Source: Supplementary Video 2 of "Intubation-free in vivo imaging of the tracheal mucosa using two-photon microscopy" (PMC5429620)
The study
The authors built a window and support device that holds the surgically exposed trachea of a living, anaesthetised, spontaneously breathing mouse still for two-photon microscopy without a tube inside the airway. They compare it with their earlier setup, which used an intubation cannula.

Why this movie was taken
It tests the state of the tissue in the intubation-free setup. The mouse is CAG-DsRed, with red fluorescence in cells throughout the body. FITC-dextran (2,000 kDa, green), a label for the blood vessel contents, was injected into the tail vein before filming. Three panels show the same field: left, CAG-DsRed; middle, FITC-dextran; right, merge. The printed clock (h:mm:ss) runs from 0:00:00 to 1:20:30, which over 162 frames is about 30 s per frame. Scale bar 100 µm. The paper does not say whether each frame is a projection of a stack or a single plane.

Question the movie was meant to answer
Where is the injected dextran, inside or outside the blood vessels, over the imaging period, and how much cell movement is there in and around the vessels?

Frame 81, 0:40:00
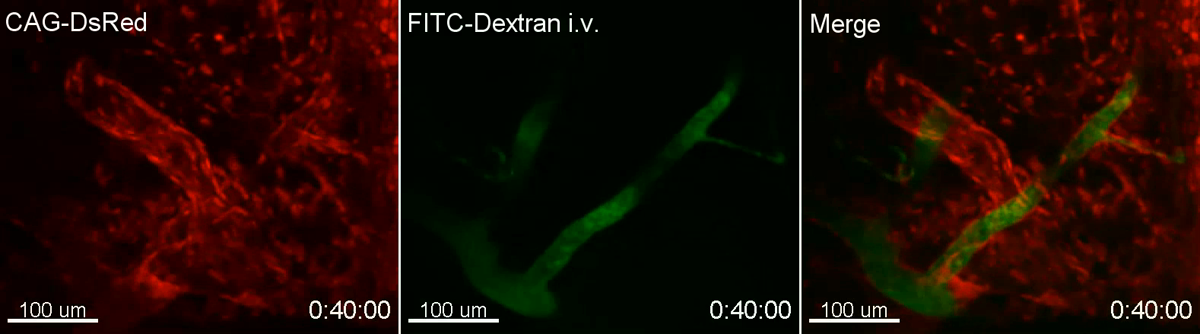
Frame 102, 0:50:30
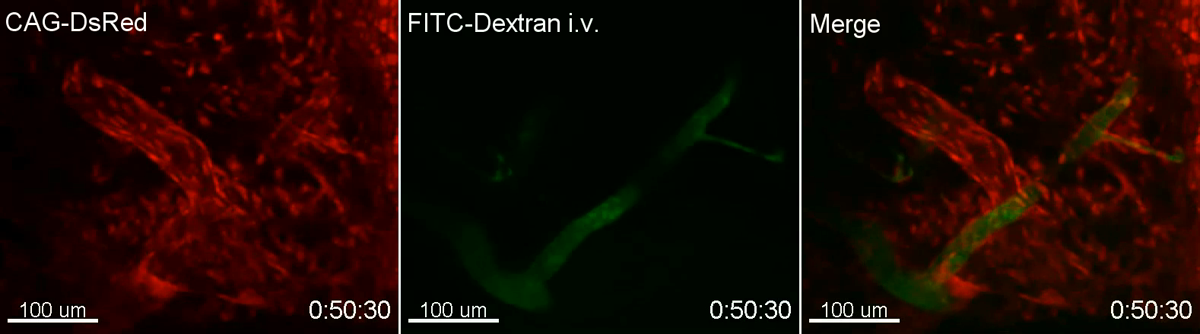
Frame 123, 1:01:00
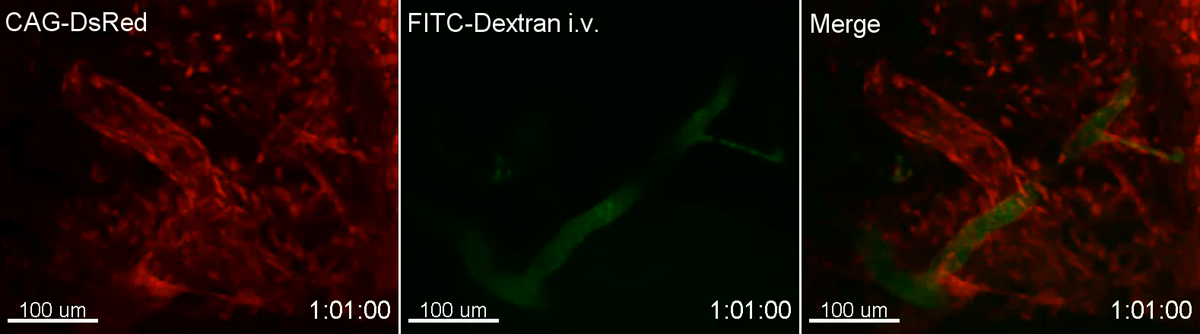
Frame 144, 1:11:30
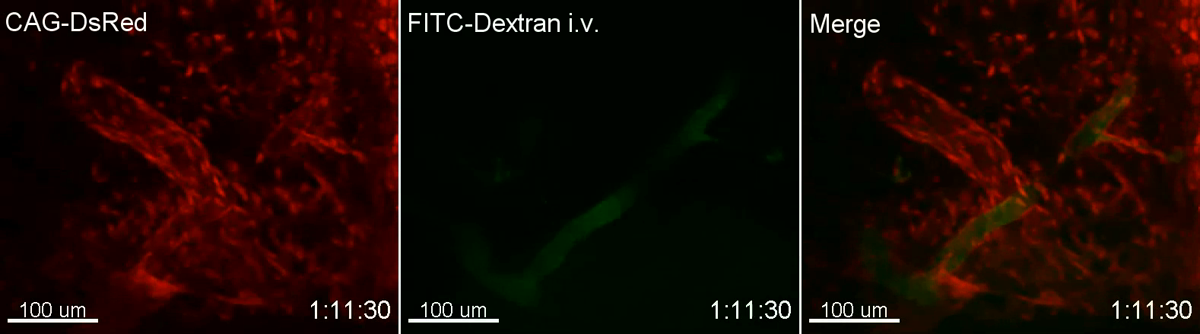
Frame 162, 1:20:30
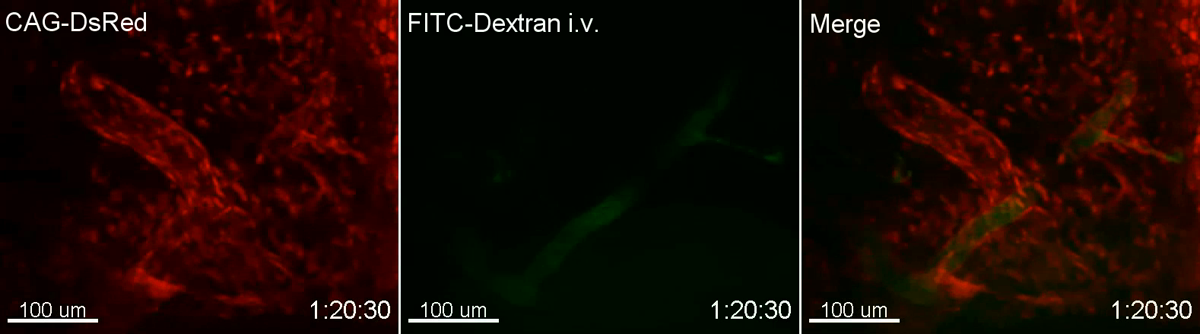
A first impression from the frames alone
A leukocyte-like cell crawls out along a capillary-sized branch, and a similar cell comes back. Seen: a sharp dextran gap with faint DsRed signal inside it travels from the branch base to its tip (about 1:00:30 to 1:06) at about 13 µm/min, with dextran on both sides. From about 1:09:30 a DsRed body travels from the tip back to the main vessel at about twice that speed. Known: intravascular patrolling monocytes crawl at such speeds, with or against flow, while free blood cells would cross the branch between frames. Inference: at least one of the two trips must be against the flow unless flow reversed, so active crawling is likely. Intravascular patrolling in an airway mucosal branch is not mentioned in the background. It is not shown that one cell made both trips.

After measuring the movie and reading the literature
White-cell-like bodies move slowly through one tracheal capillary
In a living mouse's windpipe lining, a white-cell-like body moved slowly out along one hair-thin blood vessel, and a few minutes later a similar body came back about twice as fast; during the first trip only, the usual flicker of the blood label in that vessel fell.

A thin side branch, about 80 µm long and of capillary calibre, leaves the main dextran-filled vessel. Its dextran normally flickers from frame to frame, probably because red cells, which exclude dextran, pass through (inference).

From frame 122 to 133 a sharp, cell-length gap moves from base to tip at 12.3 µm/min with dextran on both sides. In its clearest frames it falls to tissue background, so dextran is displaced. Faint DsRed rides in it: 11.2 grey levels of excess against 0.3±1.2 when the same track is placed at other times, although single frames are mostly within noise. From frame 140 to 146 a brighter DsRed body returns at about 25 µm/min. The field is steady to 0.1 px. The first reader's description is correct.

An intraluminal leukocyte is therefore well supported, in one branch and two trips. What it does to flow is less certain. During the outward trip dextran in the branch is about 40% brighter, and base-side flicker is lower than in any of 54 other windows. But tip-side flicker is as low in 6 of 54 windows, the return trip shows no quieting, and a similar gap in Video 1 shows none either. So a slow-moving plug is likely for one event only, and cause is untested: flow may have dropped for another reason. On the return trip the body trails a zone without dextran or extra DsRed, which fits red cells packed behind a cell moving with flow, or a collapsed lumen.

Active crawling is plausible, since the outward speed equals that of patrolling monocytes, 10-16 µm/min, but a tight plug pushed slowly is not excluded. The claim that one trip opposed flow is not supported, because direction was never measured. Cell type and whether one cell made both trips cannot be told.

Other movies give one gap each: Video 1 at 30 µm/min with inconsistent cell signal, and intubated Video 3, where a cell does fill the gap but the vessel had quietened beforehand.

The paper reports few motile cells around vessels and, in Fig. 2, interstitial speeds, but not capillary transit. Intravascular crawling is established in kidney, skin and mesentery, and capillary crawling with impaired perfusion in infected skin. I found none for tracheal capillaries, so this is a known behaviour at a new site. Line scans with monocyte and neutrophil labels would decide it.

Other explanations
1. Passive plug pushed by pressure, flow reversing between trips (about 0.38 outward). For: smooth speed, near-full lumen. Against: needs very slow net flow and a reversal within about 4 min; neither is seen.
2. First reader's 'one trip must be against the flow' (about 0.25). If the quiet period means little flow, there was little to oppose; direction was never measured.
3. Flow in the branch fell for another reason and the cell crawled in while it was quiet (about 0.3). For: Video 3 quietened before its body appeared. Against: here the quiet period matches the transit.
4. Perivascular cell or travelling wall constriction (about 0.08). For: no z-stack. Against: no dextran at any displayed depth in the gap, DsRed travels with it.
5. Red cells alone, or a collapsed lumen: about 0.05 for the outward gap; for the return dark zone, collapse about 0.25. The moving bodies carry DsRed.
6. Drift, focus or compression artefact (<0.02): checks.
Neutrophil, monocyte or lymphocyte: cannot tell. Same cell on both trips: cannot tell.

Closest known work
Nearest: PMC3898614 (opened, passages): Ly6C-low monocytes crawl inside dermal, kidney and mesenteric vessels at 10-16 µm/min at steady state, including kidney capillaries seen against intravenous dextran. Same: speed, intraluminal, uninflamed. Left as new: the trachea as a site, and one event with quieter dextran during transit; cell type is not shown here.
PMC8485030 (opened, passages): microvascular crawling independent of flow direction, about 9-10 µm/min in lung and kidney.
PMC4192594 (opened, passages): neutrophils crawl with and against flow in skin capillaries in S. aureus infection and impair perfusion. Differs: infection, skin. This already covers crawling with occlusion.
PMC4521583 (opened, passages): monocytes patrol large lung vessels at 10±4.6 µm/min, explanted lung.
PMC4152173 (opened, passages): leukocyte rolling in tracheal venules at about 20-44 µm/s, far faster; no capillaries in the passages read.
PMC8962364, PMC12340613 (search results only): capillary stalls in brain. PMC7763965 (search result only): white cells appear as gaps in nailfold capillaries.

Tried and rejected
Against the plugging reading: tip flicker equally low in 6 of 54 other windows; no quieting on the return trip; none in Video 1; in Video 3 quieting preceded the body. My earlier wording that red-cell traffic 'almost stopped' is narrowed to lower base-side flicker in one event; 'three times steadier' compares with neighbouring frames, and against the median window it is about 2.3 times. Per-frame red peak test: mostly within null, replaced by track tests. Drift, duplicates, focus jumps: rejected for frames 116-155. Frames 30-80: branch out of view, so other trips cannot be counted. Left loop: too faint. Flow direction: not measurable. Searches 21, 28, 33 found no airway capillary match; they cover titles and abstracts only.

